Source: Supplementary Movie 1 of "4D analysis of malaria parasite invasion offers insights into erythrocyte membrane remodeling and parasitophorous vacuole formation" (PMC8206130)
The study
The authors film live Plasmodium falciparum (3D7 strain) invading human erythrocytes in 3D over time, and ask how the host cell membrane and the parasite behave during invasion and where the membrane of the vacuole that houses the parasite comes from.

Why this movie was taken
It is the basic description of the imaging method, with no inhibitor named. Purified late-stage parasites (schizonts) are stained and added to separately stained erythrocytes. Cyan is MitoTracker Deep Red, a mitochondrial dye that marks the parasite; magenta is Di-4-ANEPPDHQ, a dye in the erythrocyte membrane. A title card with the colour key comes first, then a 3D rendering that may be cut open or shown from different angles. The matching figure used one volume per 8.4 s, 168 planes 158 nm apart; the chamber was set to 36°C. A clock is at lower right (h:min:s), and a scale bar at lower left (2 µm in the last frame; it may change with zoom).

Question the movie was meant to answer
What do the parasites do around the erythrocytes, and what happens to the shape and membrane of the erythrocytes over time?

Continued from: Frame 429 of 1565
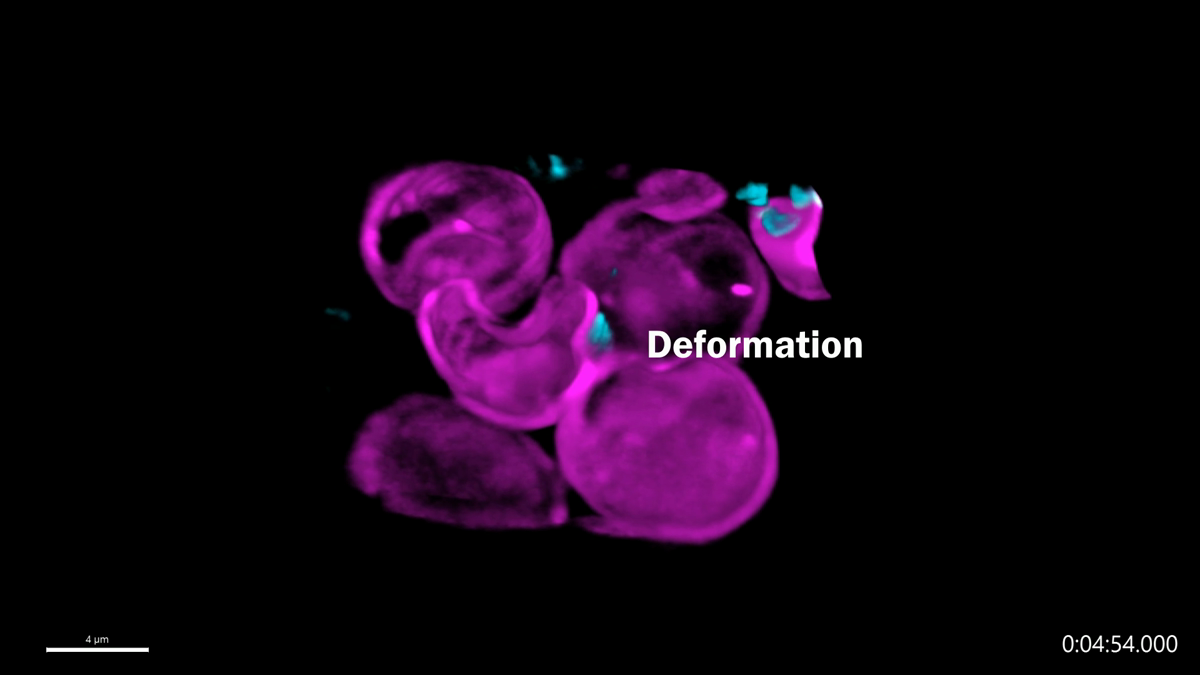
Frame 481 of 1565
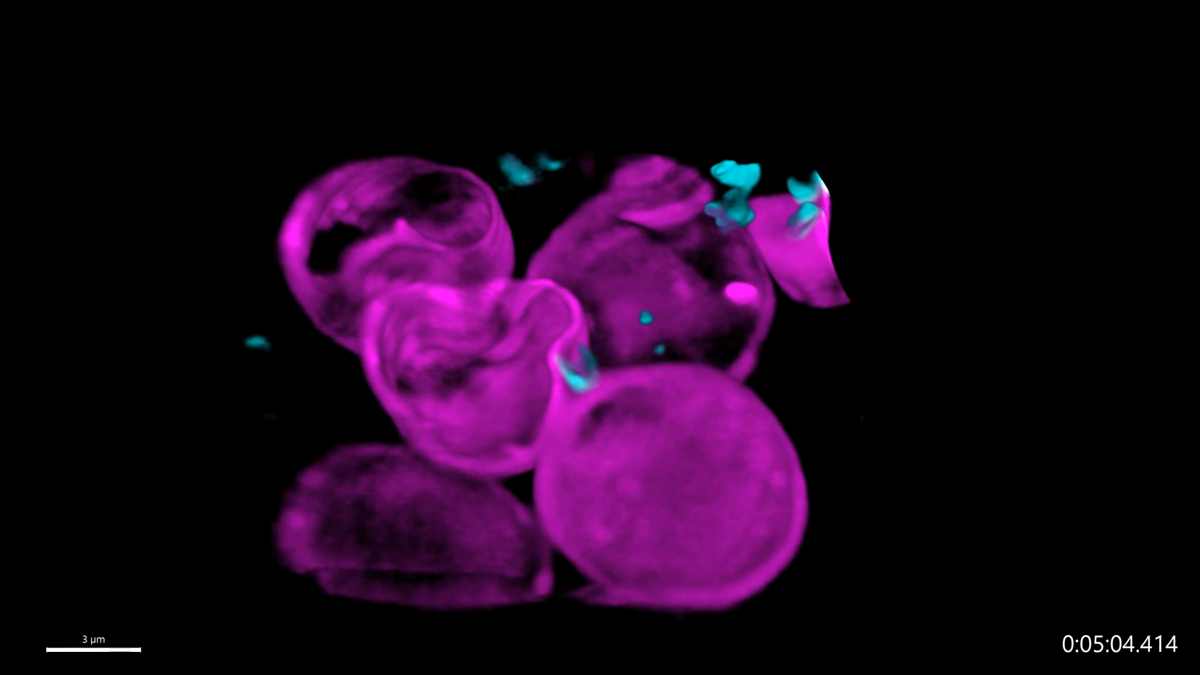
The attached merozoite and its erythrocyte are in active contact, and the host is bending more sharply. The shape holds through 5:01 and has changed by 5:02, so this is one volume step of roughly 8 s. The shallow flank dent becomes a tight hook, with a host-membrane lip curling over the merozoite, now deeper in the junction with the large neighbour. Its MitoTracker has become a crescent with membrane dye in its hollow, which could mean partial wrapping or just overlap in depth; entry is not shown. Parasite actomyosin pulling on adhesins probably bends the membrane, with adhesion helping it wrap.

The same erythrocyte's deep cup also looks shallower, but much of that is the section moving: the cup already fills in between 4:54 and 5:01, within a single held volume. Whether the whole cell buckles or rolls under the merozoite's pull therefore cannot be told here, unlike the flank hook, which appears only with the new volume. Its neighbours stay rounded and unspiked.

Other merozoites remain mobile, one group now bridging the sliver and the adjacent erythrocyte. Spots appearing earlier at 4:54 came from a shifting cut plane.

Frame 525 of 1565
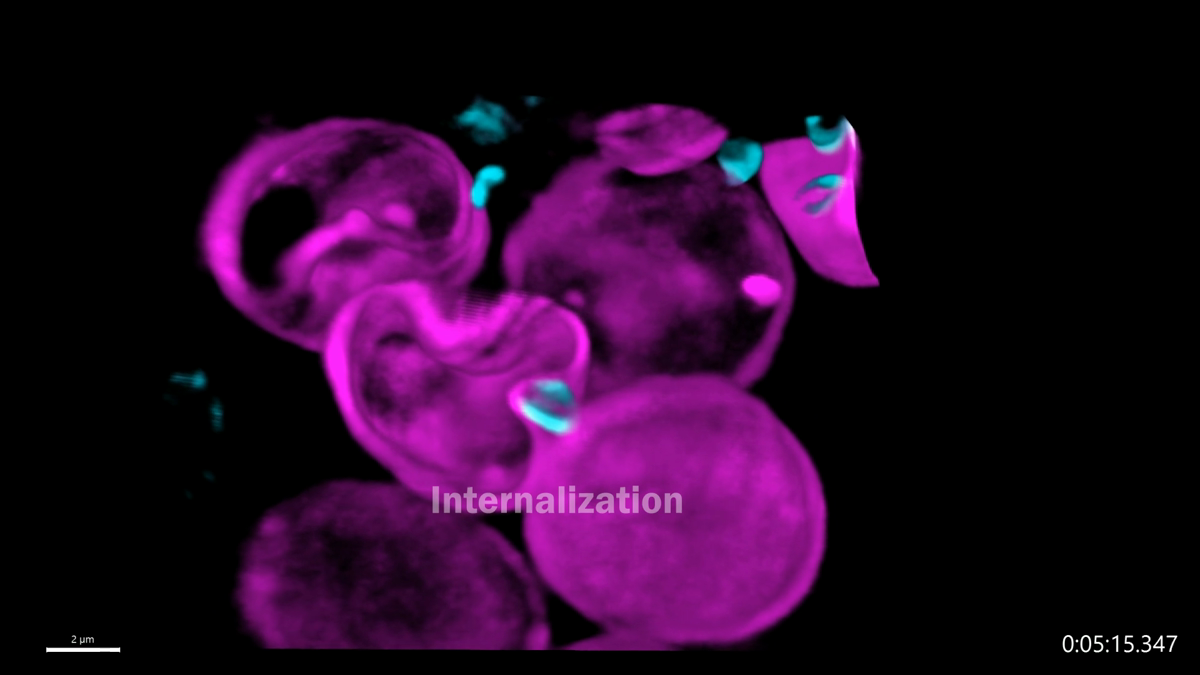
The merozoite is now entering its host: it has moved from the erythrocyte's surface into a pocket in its flank, matching the movie's "Internalization" label. The arrangement holds through 5:09.9 and changes by 5:11, another single volume step; afterwards mainly the zoom and cut plane change. The hooked lip has given way to a smooth cup, with membrane dye lining the side facing the cell interior. Host bilayer therefore at least contributes to the pocket wall, though unlabelled parasite lipid could be mixed in. Probably the AMA1–RON2 junction has formed and the actomyosin motor is pulling the parasite through, but neither is labelled. The pocket still appears to face the large neighbour, so sealing is not shown.

The same erythrocyte's upper cup looks deep again, but its jagged edge shows that the section is grazing that membrane, so the cup may be the same dimple cut at another depth; a wave of buckling is possible but not demonstrated. A second merozoite now touches another erythrocyte without obvious denting, and no host cell has become spiky.

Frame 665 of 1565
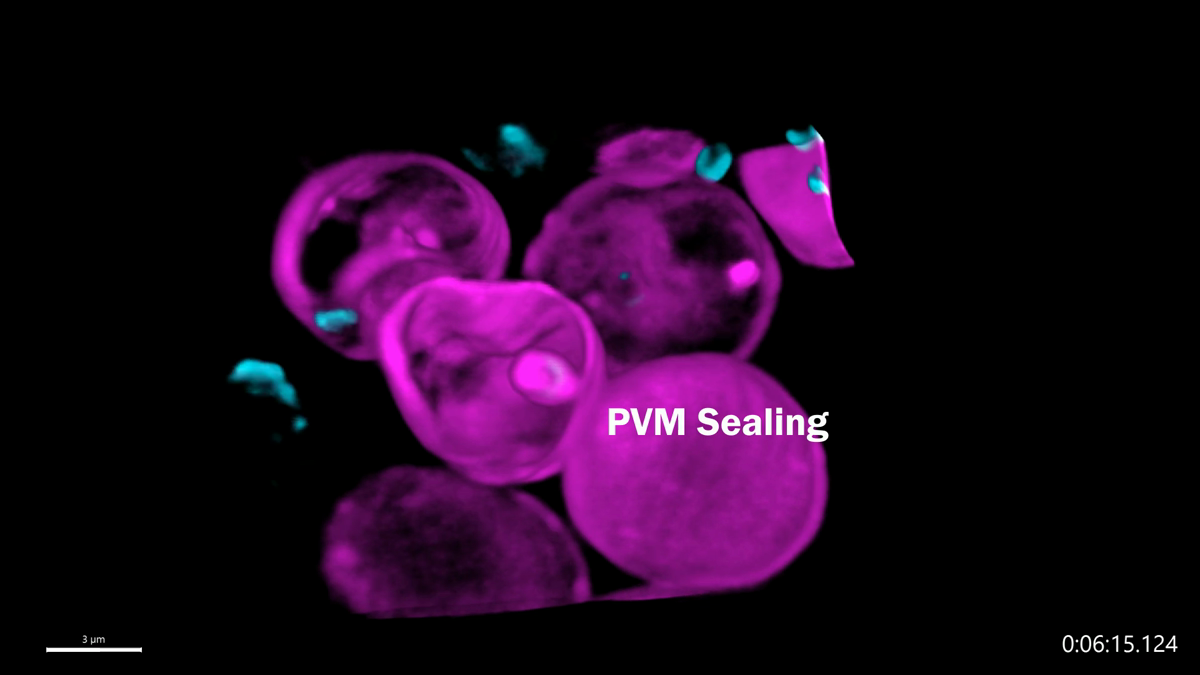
The merozoite has moved from an open flank pocket into a rounded, membrane-lined compartment inside its host. MitoTracker forms a ring in the pocket at 5:19, then at 5:28 a teardrop tapering toward the entry side, as expected for a parasite squeezing through a narrow junction. Each change takes one volume, and by 5:37 the tail has nearly gone, so the passage takes about 20–25 s from first entry, probably driven by actomyosin.

By about 5:45 the compartment stands clear of the flank in section, and at the movie's "PVM Sealing" label, by 6:15, no neck is visible and membrane dye surrounds a body about 2 µm wide. Host bilayer has probably wrapped the parasite and pinched off, though a thin out-of-plane stalk can't be excluded. The strong lining supports a substantial host contribution to the vacuole membrane, unless dye has spread into parasite membrane. The brightest MitoTracker switches side within the lining between 5:45 and 6:08, so the enclosed parasite is probably turning. It looks faint at 6:15, probably hidden behind the lining rather than lost.

The host's upper cup persists through 5:35, then looks largely relaxed into a rounder outline by 6:15, partly helped by the tilted view; no spikes have appeared. Other merozoites shift between erythrocytes without clear entry.

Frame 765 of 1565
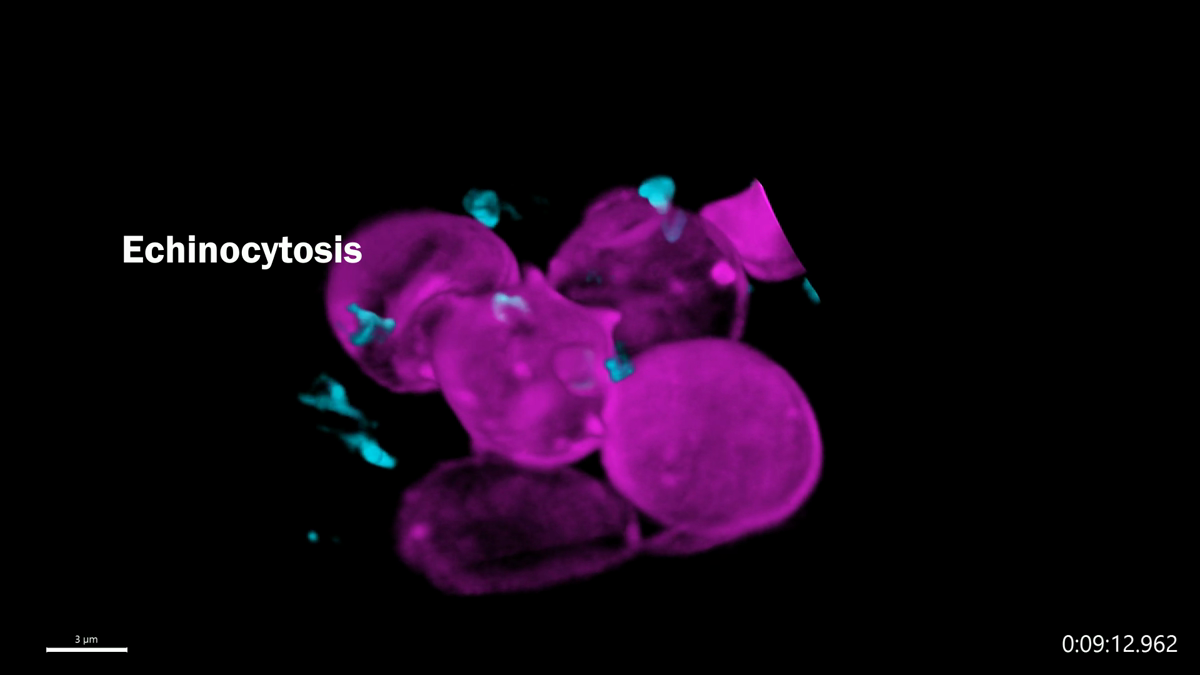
The infected erythrocyte is now undergoing echinocytosis while keeping its parasite. At 7:02 its outline is rounded, with at most slight angularity. Blunt corners rise at 7:25, tapered projections stand out by 7:38, before the movie's "Echinocytosis" label, and more corners form by 9:13. Spiking thus began a little over two minutes after entry at 5:11, far slower than entry itself. Its uninfected neighbours stay smooth in the same medium and light, which points to a response local to this cell. Rhoptry secretion is the likeliest trigger: when R1 peptide or cytochalasin D blocks entry, erythrocytes touched by merozoites still become spiky, so internalization itself is not required. Rhoptry lipid expanding the outer leaflet fits; calcium entry with ion and water loss is less favoured, since chelating host calcium did not prevent spiking (PMC4344246). None of these is measured here.

The MitoTracker ring returned inside the membrane-lined compartment by 6:24, confirming that its faintness at 6:15 was masking. The compartment persists near the entry flank, its lining now less distinct, probably because host surface covers it in the less cut-open view.

Another merozoite stays at the junction beside that flank, and MitoTracker overlaps the cell's upper part at 9:13; neither shows a second entry.

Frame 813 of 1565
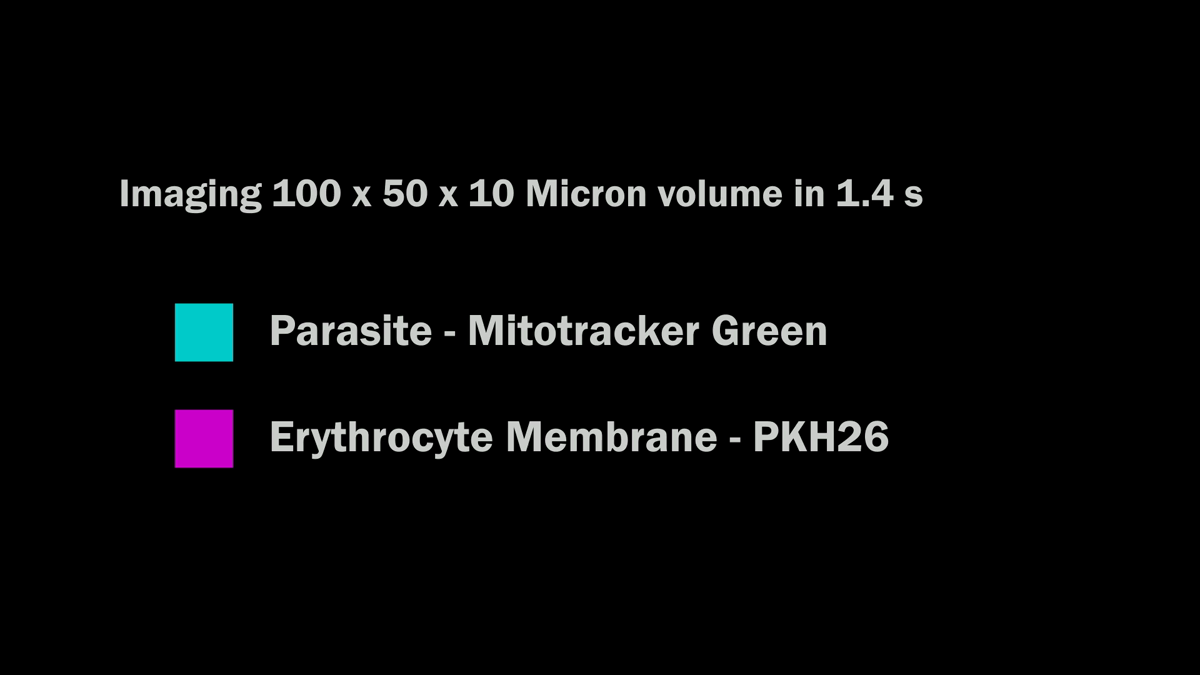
The infected erythrocyte stays an echinocyte, keeping its corners and tapered projections through 11:47, about six and a half minutes after entry, with no recovery. Its neighbours remain smooth, strengthening the case for a local response. The parasite's rounded compartment persists by the entry flank. MitoTracker inside it becomes hard to see, probably masked by host membrane again, though bleaching or lost mitochondrial potential can't be excluded. The MitoTracker over the cell's upper part projects beyond its margin from 9:36, so that parasite is probably on the surface. The merozoite at the flank junction also stays outside, with no second entry evident.

The title then introduces a new experiment, so the cells' disappearance is no event. Volumes every 1.4 s could resolve denting and entry that previously fell within single steps. PKH26, a lipophilic dye with long hydrocarbon tails, offers an independent test of host lipid around the parasite. MitoTracker Green depends less on mitochondrial potential, so brightness cannot be compared across experiments.

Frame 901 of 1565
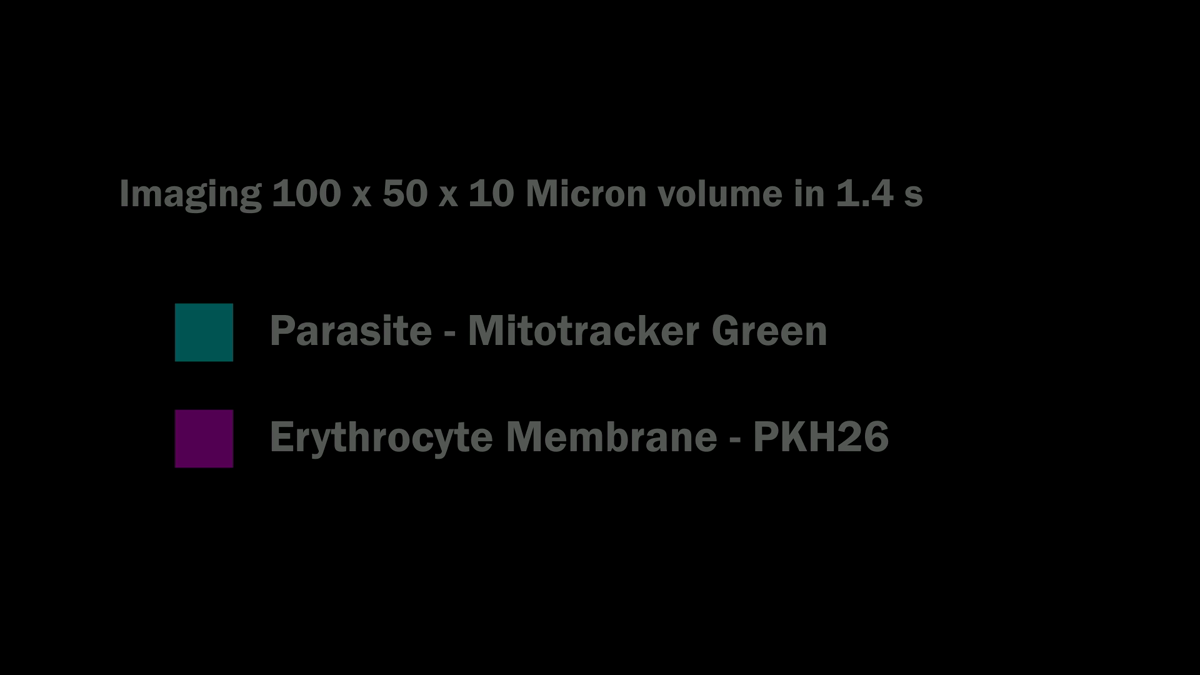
No parasite or erythrocyte of the second experiment is in view yet: the title and key brighten, then fade, so the dimming of the MitoTracker Green and PKH26 labels reports neither bleaching nor dye loss. No biological time can be read from this interval, and the first infected erythrocyte's recovery or further spiking stays unknown.

The stated volume matters for what the next cells can tell us. An area of 100 × 50 µm could hold dozens of erythrocytes, each about 8 µm wide, so several merozoites' fates might be compared with many uninfected neighbours. That would test the local reading of echinocytosis, so far based on one infected cell. The 10 µm depth only just exceeds an erythrocyte's diameter, so merozoites may still leave the volume, and disappearance alone should not be read as entry. The new cells' starting shape must again be checked, because PKH26 staining could itself alter the membrane.

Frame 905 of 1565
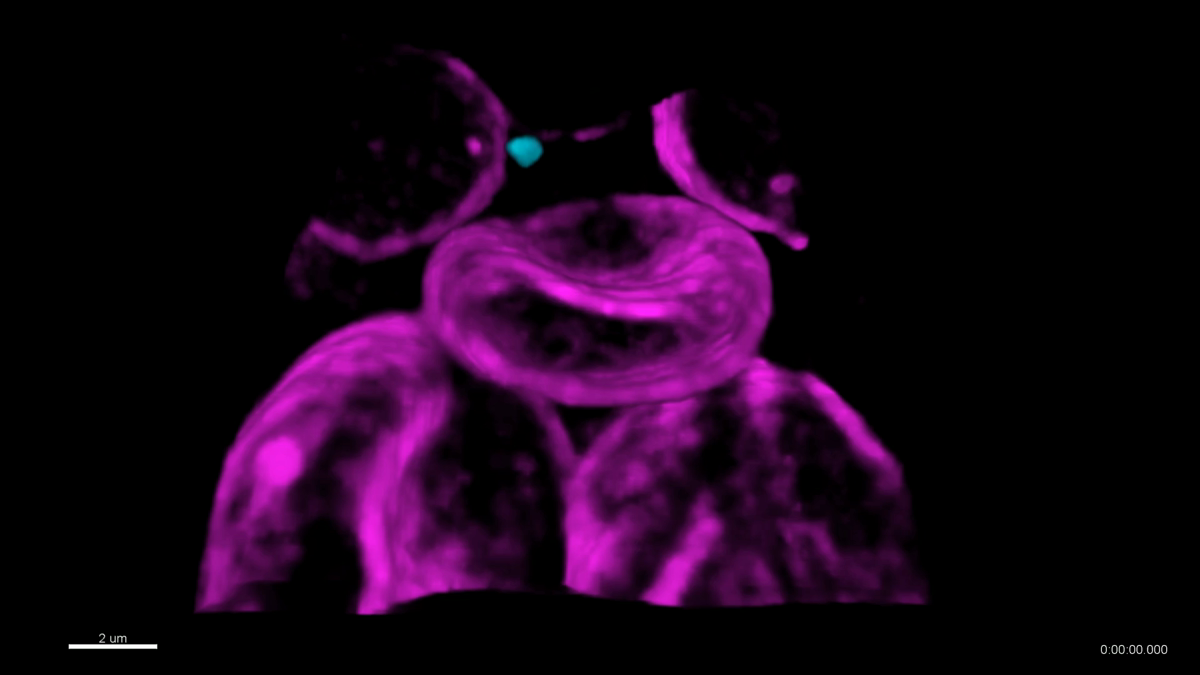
The second experiment opens with the parasite already free: at clock zero a single compact MitoTracker Green body, about 0.8 µm across, touches or nearly touches the flank of one erythrocyte. That fits a lone merozoite, with the dye perhaps filling only part of it. No schizont is in view, so its egress probably happened earlier or outside this region. Attachment cannot be judged from one time point, and the host margin beside it is rounded, with no clear dent.

About five erythrocytes surround it, smooth and unspiked, so PKH26 staining has not visibly crenated them. The most complete one is about 8 µm wide with a curved fold or dimple, as expected of a flexible biconcave disc; others are cut open at the volume's edge. Several contain PKH26 spots without MitoTracker, including one just inside the membrane facing the merozoite, so such spots belong in the baseline.

This view is a small crop, so my expectation of comparing dozens of erythrocytes does not hold here.

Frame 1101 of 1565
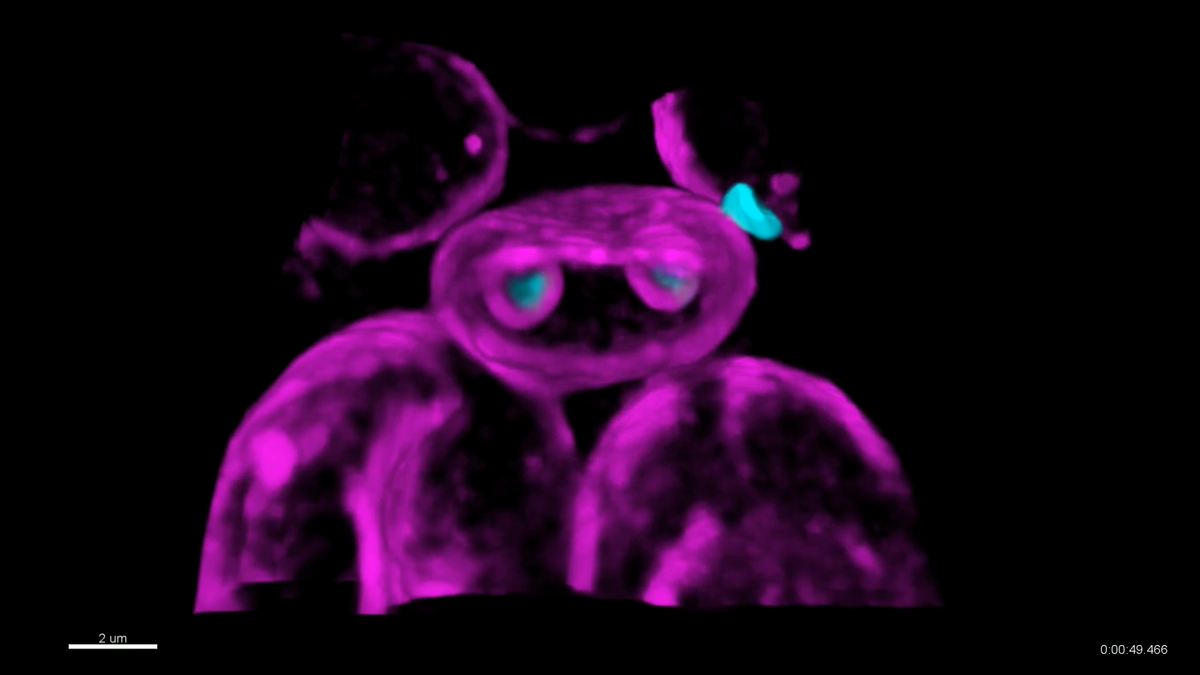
Two merozoites have entered the same erythrocyte, both through its concave face. One is in the dimple by 4.5 s and two by about 10.5 s; at 16 s the membrane beneath them kinks and tilts sharply, the nearest thing here to strong deformation. At 17 s a PKH26-lined bulge forms under the first, which is inside by 19.5 s. The second stays on the surface until 25 s, then its pocket bulges inward; at 27–28.5 s its MitoTracker lies on both sides of the dimple membrane, as expected halfway through a tight junction, and by 29 s it is inside. Each passage takes only about 2–5 s, after several seconds on the surface, probably driven by its own actomyosin motor; neither motor nor junction is labelled. Displayed volumes change about every 1.0 s on this clock, so real times could be 1.4-fold longer if each took the stated 1.4 s.

PKH26 thus repeats the Di-4-ANEPPDHQ result. The merozoites outside lack an obvious PKH26 rim, so host membrane is the likeliest source of much of the lining of the 1.7 µm pockets, though dye transfer isn't excluded. Both pockets still adjoin the dimple membrane at 49 s, so sealing is unproven.

The host dimple flattens and the cell narrows slightly, perhaps because the pockets consume spare membrane; no spikes appear. Other merozoites pass or touch neighbours without visible entry.

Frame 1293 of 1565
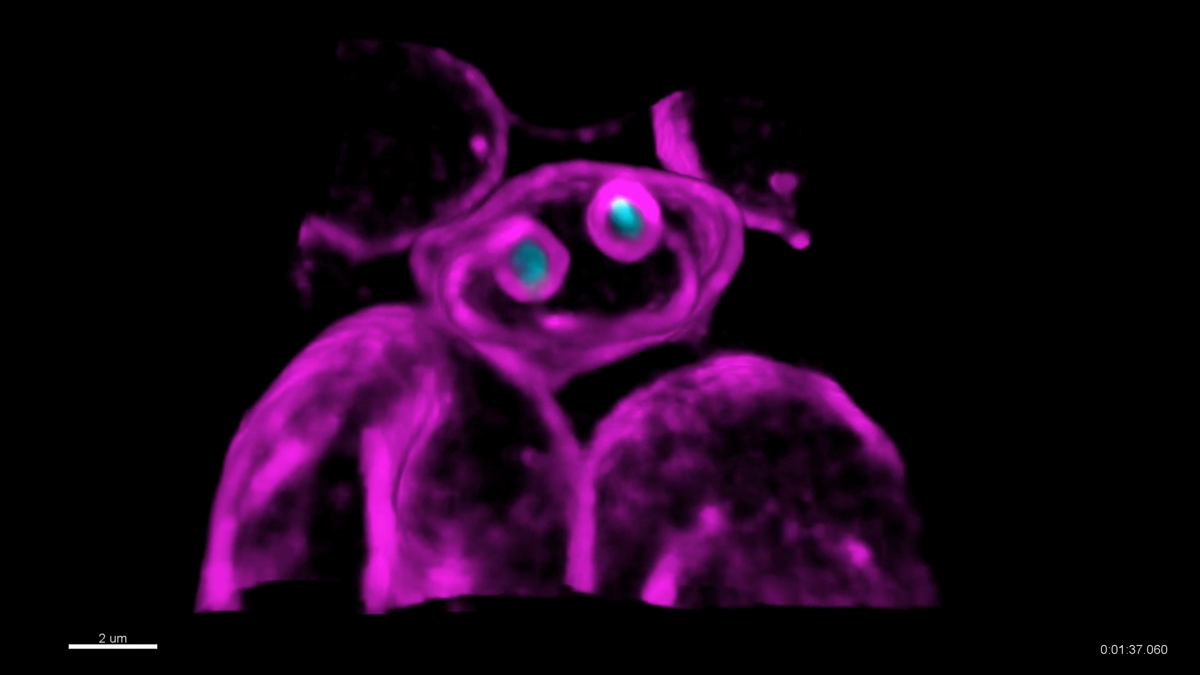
The two parasites now appear enclosed in separate vacuoles, and sealing is much likelier than at 49 s. The bright dimple membrane joining the pockets thins from about 1:01 and is largely gone between them by 1:07. By about 1:13 PKH26 forms an almost closed ring, about 1.7 µm wide, around each MitoTracker signal, and both rings persist to 1:37. That is within a minute of entry, similar to the first cell. Host membrane has probably pinched off behind each parasite, although a thin stalk outside the cut plane remains possible.

The vacuoles also shift, their centres closing from about 3.2 to 2.4 µm as the host tilts and its outline turns from smooth oval to angular. Relaxation of the dimple or flow of host cytoplasm probably carries them. One vacuole bulges briefly where MitoTracker reaches its rim, suggesting that the parasite still moves inside. A pointed corner on the host's free margin by 1:32 could be early echinocytosis, but no distinct spike has formed, and the neighbours hold their shape.

Other merozoites only pass by: one rests on the host's rim at 55 s, and one slips between host and neighbour at about 59 s to 1:01. Both, and the one lodged beside a neighbour, are gone by 1:05 without visible entry.

